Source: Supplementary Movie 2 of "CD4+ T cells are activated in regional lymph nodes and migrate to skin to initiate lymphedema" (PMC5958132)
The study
The authors injure lymphatics in mice, either by tail skin and lymphatic excision or by removing the popliteal lymph node with its fat pad and attached lymphatic vessels (PLND), and examine the part CD4+ T cells play in what follows. CD4 knockout mice are compared with wild-type mice and with knockout mice given naive CD4+ T cells from wild-type spleens (AT mice).

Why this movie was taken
It shows the AT condition after PLND; companion movies show the other genotypes. T cells were injected starting 2 weeks after surgery; the schedule gives analysis at 4 weeks. Indocyanine green (ICG), a near-infrared dye taken up by lymphatics, was injected into the first webspace of the dorsal hindfoot. After about 30 min awake, the mouse was re-anaesthetised and the hindlimb filmed through a stereomicroscope. Single greyscale panel; brighter means more ICG signal. 224 frames; frame interval and scale are not given, and no clock is printed.

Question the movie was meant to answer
Does the ICG signal in the hindlimb collecting lymphatic vessels change over time, as a readout of pumping, and how often?

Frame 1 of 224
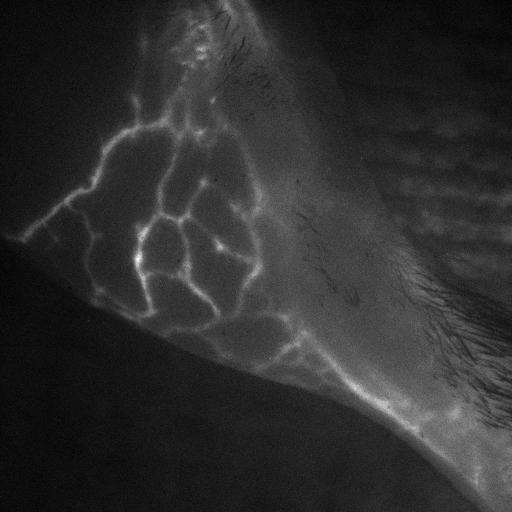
The mouse's hindlimb lymphatics are draining the foot after their normal route, through the popliteal node, was removed. Normally, blind-ended capillaries take up interstitial fluid, protein and immune cells and pass them through pre-collectors to collecting vessels, whose smooth muscle contracts rhythmically and whose valves keep lymph moving proximally. Other work shows that inflammatory cells around injured collectors can weaken this pump, through perilymphatic fibrosis and through iNOS-derived nitric oxide, which swamps the endothelial signal that times relaxation. Here naive CD4+ cells were given to a CD4-deficient mouse after surgery, so the test is whether restoring that one population changes pumping. A contraction should appear as a packet of ICG filling and then leaving a collector segment.

At this moment ICG fills a continuous polygonal mesh of fine vessels, and a thicker, straighter vessel along the limb margin, probably a collector. The mesh resembles dermal capillaries and pre-collectors; dye there could mean backflow or collateral drainage around the excised node, though normal skin uptake is also possible. The haze along the limb beside the probable collector may be leaked or interstitial dye, or scatter from deeper vessels. The brighter mesh segments may simply hold more lymph; one frame cannot reveal contraction.

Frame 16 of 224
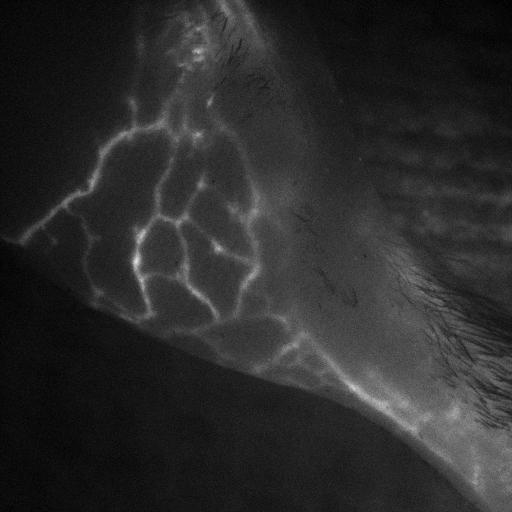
The margin vessel, probably a collector, is already cycling weakly. It loses lymph twice in this stretch, giving up about 6% and then about 9% of its brightness within one or two frames, and refills over the next few frames each time. Fast loss with slower refilling is what a weak contraction followed by filling from the foot would give. The limb is still settling by a few pixels, so these first small cycles are less secure than a larger one would be.

The superficial mesh keeps its branches and shows no matching beat. That fits capillaries and pre-collectors, which have little or no smooth muscle and fill passively, so its stillness says little about the pump.

The diffuse signal over the limb is dimmer by the end, but the mesh and the empty background dim in the same frame, so at least part of this is a field-wide brightness dip and not lymph leaving a deep vessel.

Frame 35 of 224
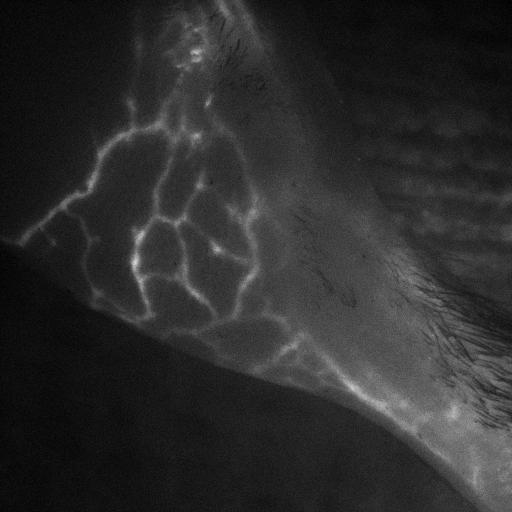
The probable collector ejects part of its lymph three times in this interval, each time losing about 13–15% of its brightness in one or two frames and refilling over three to six. It happens to be full again in the last frame, so comparing first and last images would hide the cycle. The limb is now nearly still from frame to frame and the mesh shows no matching beat, which makes tilt an unlikely cause and contraction the better one.

At the third loss the lymph appears to move on. A blurred line continuing from the collector, running deeper beside the mesh, fades with it while a patch further up the limb brightens. This is the first sign that the collector dives under the skin and passes its lymph proximally, bypassing the mesh; the blur keeps it tentative.

The diffuse signal's recovery early on is mostly the end of a field-wide dip. In the mesh, the oblique vessel nearest the foot begins to fade while a branch near its upper end gains dye, so slow redistribution may be under way there.

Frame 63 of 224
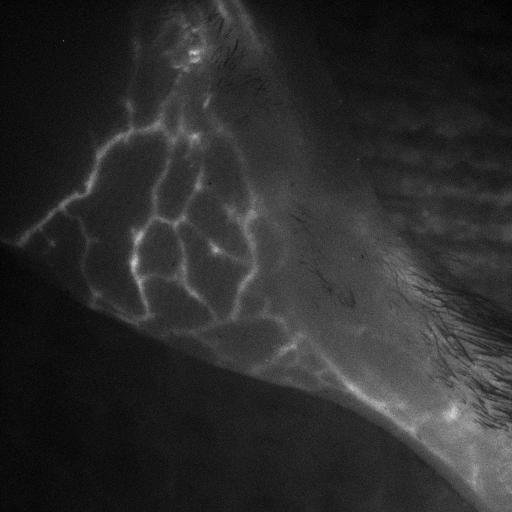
The probable collector is pumping repeatedly, with four quick losses of about 15–20% in this interval, spaced five to nine frames apart. Each loss takes one or two frames and the refill takes four to eight, the sawtooth expected when contraction ejects lymph and relaxation lets more enter from the foot. The visible length dims together, so any travelling wave is faster than the frames resolve.

At the second, third and fourth losses, a blurred deep path that continues from the collector beside the mesh brightens as the collector dims. Lymph is therefore probably ejected proximally into a deeper segment, and the limb barely moves between these frames, so tilt would not explain the exchange.

A short faint streak in the deep tissue and a focal bright spot near the foot both gain signal through the interval without beating, which suggests dye is accumulating in or around other vessels.

The mesh does not beat, but its lymph is not quite static: its oblique lower branch and the link from the bright node fade, while an upper branch gains dye.

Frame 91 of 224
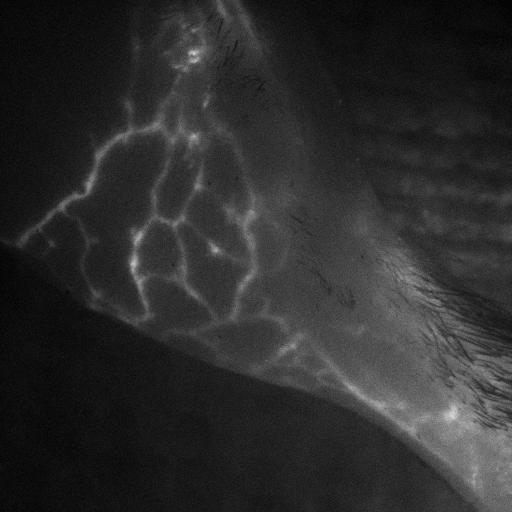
The probable collector goes through four more ejections, losing about 14–25% of its brightness each time, and the last image catches it one frame after the fourth. Its fainter end state is therefore a phase of the beat and not lasting drainage. The cycle slows somewhat, to six to eleven frames per beat, with long, steady refilling between the abrupt losses.

Lymph leaving the collector can now be followed. At the second and third losses the deep path beside the mesh, continuous with the collector's upper end, brightens as the collector dims. At the fourth, the collector and this deep path empty together and a vessel along the upper edge of the limb brightens further from the foot. Two segments in series passing lymph proximally would produce this, and it argues against tilt or a field-wide brightness change.

The deep tissue nearer the hairy side ends no dimmer than it began, so the limb as a whole is not losing dye. The mesh shows no beat, which suggests the main ejected stream bypasses it; the deep streak and foot-side spot stay bright.

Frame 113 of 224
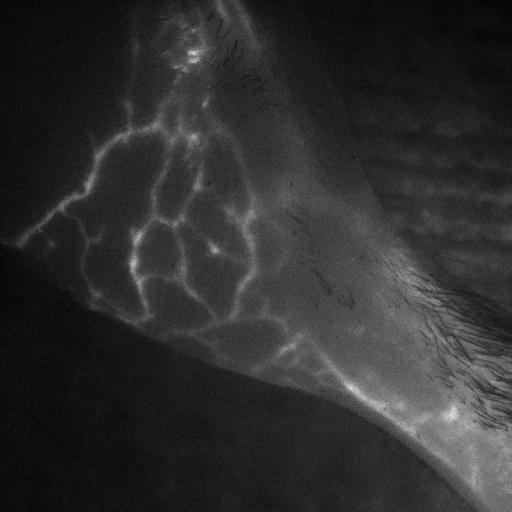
The probable collector beats three times here and is caught at a full crest in the last image, so its brighter end state is a phase of filling and not recovery from a lasting loss. The first and third ejections are small, about 10%, while the middle one removes nearly a quarter of its brightness in a single frame. Subtracting the glow of surrounding tissue, that larger beat takes about half of the vessel's own signal, so the vessel keeps a sizeable residual volume.

The middle beat is also the clearest transfer of lymph so far. As the collector dims, the deep path beside the mesh brightens in the same frame, starting at the collector's upper end and broadening further up the limb. Lymph is probably being ejected proximally into a deeper segment, and the two smaller beats show the same exchange more faintly.

The mesh shows no matching beat, but one thin side branch near its outer edge begins to fill near the end of the interval. Dye is probably entering an existing capillary there, slowly and without pulsing.

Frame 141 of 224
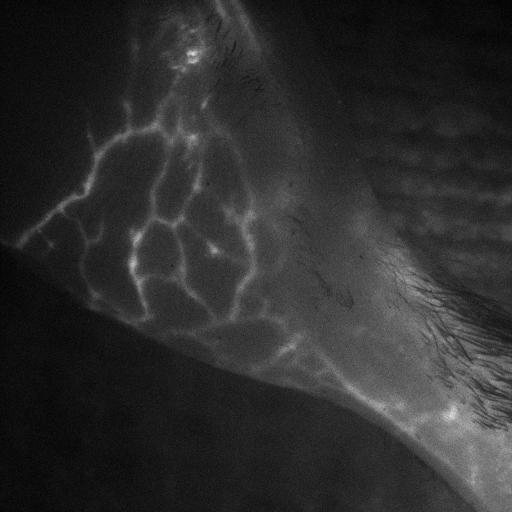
The probable collector pumps faster here, with six ejections in 28 frames, about one every five. Each takes roughly 11–25% of its brightness in one frame, and the last image falls just after the sixth, which is why it ends faint. The earlier wavering is thus a run of separate beats, with residual lymph left after each.

The deep path beside the mesh seems to work in series with it. At the second and fifth beats, this path fills strongly as the collector empties. At the third and sixth, the collector and deep path lose signal together and the vessel at the upper edge of the limb brightens. Lymph is probably relayed segment by segment away from the foot, and not simply shuttled back and forth; blur prevents tracing valves or exact boundaries.

The mesh still does not beat. The outer side branch that had begun filling extends further, and near the end another thin branch off the thick outer mesh vessel starts to show. These slow arrivals fit passive filling of existing vessels.

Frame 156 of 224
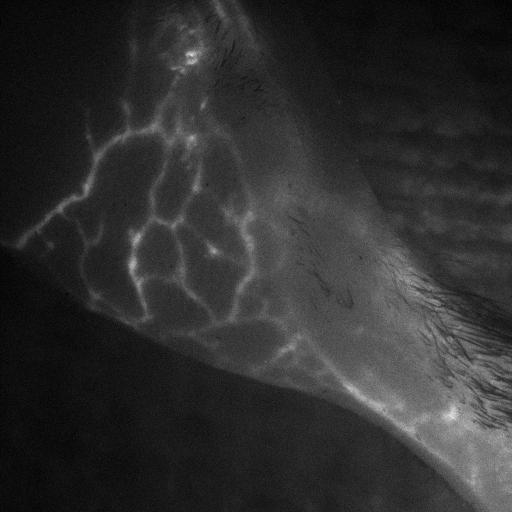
The probable collector makes two further ejections, losing about 10% and then about 18% of its brightness, and the last image shows it full between beats. The refilled end state is again part of a short cycle. The second dip is a true beat: loss takes one frame and refilling takes three.

At that second beat the collector and the deep path beside the mesh dim together while the vessel along the upper limb edge brightens. The likely reading is that lymph already held in the deep segment moves on up the limb as the collector contracts. At the smaller first beat the deep path gains slightly instead. The deep signal's recovery by the end therefore reflects refilling of this series path, and limb movement is too slight to explain these opposite changes.

The mesh stays out of step with the pump and shows no pulse. Its thin outer branches keep the dye they have gained, and the branch off the thick outer vessel continues to fill, so passive spread goes on while the pumped stream takes a different route.

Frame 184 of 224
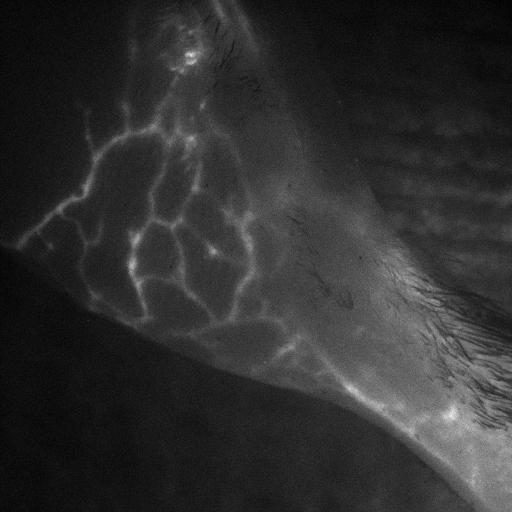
The probable collector completes five ejections in this interval, not a single slow dip, and the last image catches it full before the next. They come every five to six frames and remove about 11–23% of its brightness, with the third and fifth the strongest. The compact bright segment just below the mesh swells at the crests and gives up the most signal at each loss, so it is probably a segment where lymph collects before ejection; no valve is resolved.

The vessel along the upper limb edge brightens at all five losses. At the first and fourth, the deep path between it and the collector empties at the same time, and at the second and fifth it fills. Lymph is probably being passed on up the limb through segments that do not always contract in the same phase. The deep signal next to the mesh is low at the end while the collector is full, as expected of two pumping segments in series.

A brief field-wide brightening late in the interval does not explain the beats, since the collector falls sharply during it. The mesh does not pulse.

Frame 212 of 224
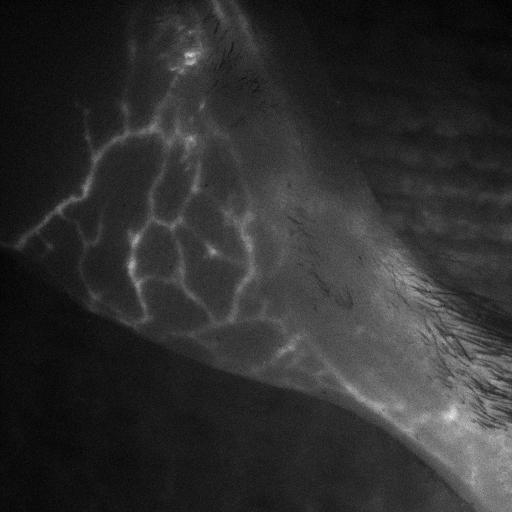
The probable collector gives five more ejections, and two of its crests are the brightest yet. At those crests, dye fills the compact segment and runs up toward the mesh junction; about 27% of the vessel's brightness then goes within two frames. The other losses are 16–20%. Fuller crests with no higher emptied level mean larger strokes, probably because more lymph is arriving from the foot, where the haze is also slightly brighter.

The ejected lymph has a visible destination. At the first two beats and the fourth, the deep path beside the mesh brightens as the collector dims. The fifth unfolds over two frames: the deep path fills first, then it and the collector empty while the upper limb edge brightens. That order is the best evidence in this interval for transport away from the foot, past the mesh and into deeper vessels.

The short bright branch at the junction and the rest of the mesh hardly change with each beat. The last image shows the collector early in refilling, so its thin state is not a lasting loss. The beats are six to seven frames apart, fairly regular.

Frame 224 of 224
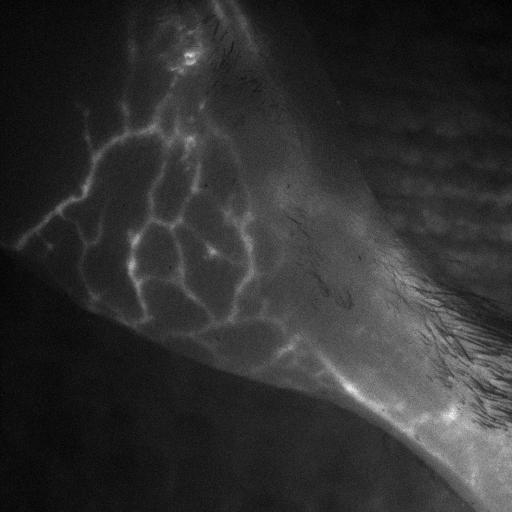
The probable collector completes another fill, ejection and refill. It fills until dye runs almost to the junction with the mesh, holds most of that lymph for two frames, and then loses about a quarter of its brightness in a single frame, most from the stretch nearest the mesh. It refills over the next six frames and ends brightest in the compact segment. Rapid loss with slower recovery fits contraction ejecting lymph and relaxation drawing in more from the foot. The interval from the previous loss is about eight frames, somewhat longer than in the preceding run.

As the collector empties, deep tissue further up the limb and the vessel at its upper edge brighten slightly, so the ejected lymph probably continues proximally under the skin. The mesh does not pulse, the foot-side bright spot stays lit, and the limb is almost motionless, arguing against a field-wide change or tilt.

Recurrent, incomplete pumping is therefore the reading, with part of the lymph left behind after each beat. Its rate per minute needs the frame interval, and any effect of the transferred CD4+ cells needs the other genotypes.

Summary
Lymphatic capillaries take up fluid from the foot, and smooth-muscle-lined collectors pump it proximally. With the popliteal node and its vessels removed, ICG here fills a polygonal superficial mesh and a probable collector along the limb margin. The mesh may be a collateral route or may contain backflow, but normal skin uptake is also possible.

The margin collector pumps throughout. It loses lymph in one or two frames and refills over about five, 35 times by my count, every 4–11 frames (mean about 6). Beats are weakest at the start and largest between frames 190 and 218. Raw brightness falls 6–27% per beat; at strong beats that is roughly half of the vessel's own signal above the tissue glow, so each stroke leaves a residue. The stills at 113, 184 and 224 show full phases, and 91, 141 and 212 show the state soon after a loss.

Much of the ejected lymph appears to move proximally along a blurred deep path beside the mesh. On some beats this path fills as the collector empties; on others both empty and a vessel at the upper limb edge brightens. The mesh shows no beats, but its dye slowly redistributes.

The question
Yes, the ICG signal in the collector changes repeatedly, with an abrupt fall and slow rise expected of contraction and filling. The limb is almost motionless between frames after the start, and the empty background and mesh do not follow the beats, so tilt or lamp changes do not explain them. Spacing is about 6 frames before frame 60, about 9 around 60–100, about 5 at 100–180 and 6–7 afterwards.

A rate per minute still needs the frame interval. A related study of hindlimb collectors took one image every 8 seconds for 30 minutes (PMC4726274), which would give about this many frames. If that schedule was used here, the rate is about 1.2 beats per minute, and faster beats could be missed.

The companion movies give context. By the same measure, the wild-type collectors I sampled show no fall above 6%, while those in the CD4 knockout show 44–58 falls in about the same number of frames, some much deeper than here. This mouse lies between them, consistent with partly impaired pumping, but one movie per condition, differing in view and tissue glow, cannot show what the transferred CD4+ cells did.

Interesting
1. The collector and the deep path seem to act as segments in series. Clear examples are frames 70–71, 104–105 and 134–135, when the deep path fills, and 123–124 and 151–152, when both empty into the upper limb edge. I am fairly confident of the exchange, less of the anatomy; a detour through deeper collectors is possible, since in other mice the deep medial system remained a drainage route after node removal (PMC5935665). Faster imaging, with dissection after Evans blue, would test it.

2. Dye builds up toward the foot while the upper limb edge loses it. The foot-side haze rises by about a third across the movie, and the edge vessel falls by over a quarter, mostly before frame 100, although pumping continues. Delivery from the foot may exceed what weak strokes export, though spread of dye from the injection site would also raise the haze. I am moderately sure. Measuring dye clearance from the foot alongside stroke size would help.

3. Some mesh branches fill late: one outer side branch between about frames 100 and 141, and another off the thick outer vessel from about 135. Others fade, including the link from the bright node and the oblique branch nearest the foot, mainly before 113. Lymph is probably entering or leaving existing vessels; growth is unlikely within one session, and focus could contribute to the fading. Photobleaching a spot of dye and tracking it would show flow direction.

4. The collector's compact bright segment swells at the same place at strong crests and gives up the most signal at each beat. It could be a pumping segment bounded by valves, or one above a narrowing; confidence is low. Staining there for valves (integrin α9), smooth muscle, collagen and CD4+ cells, with diameter recording, would distinguish these.

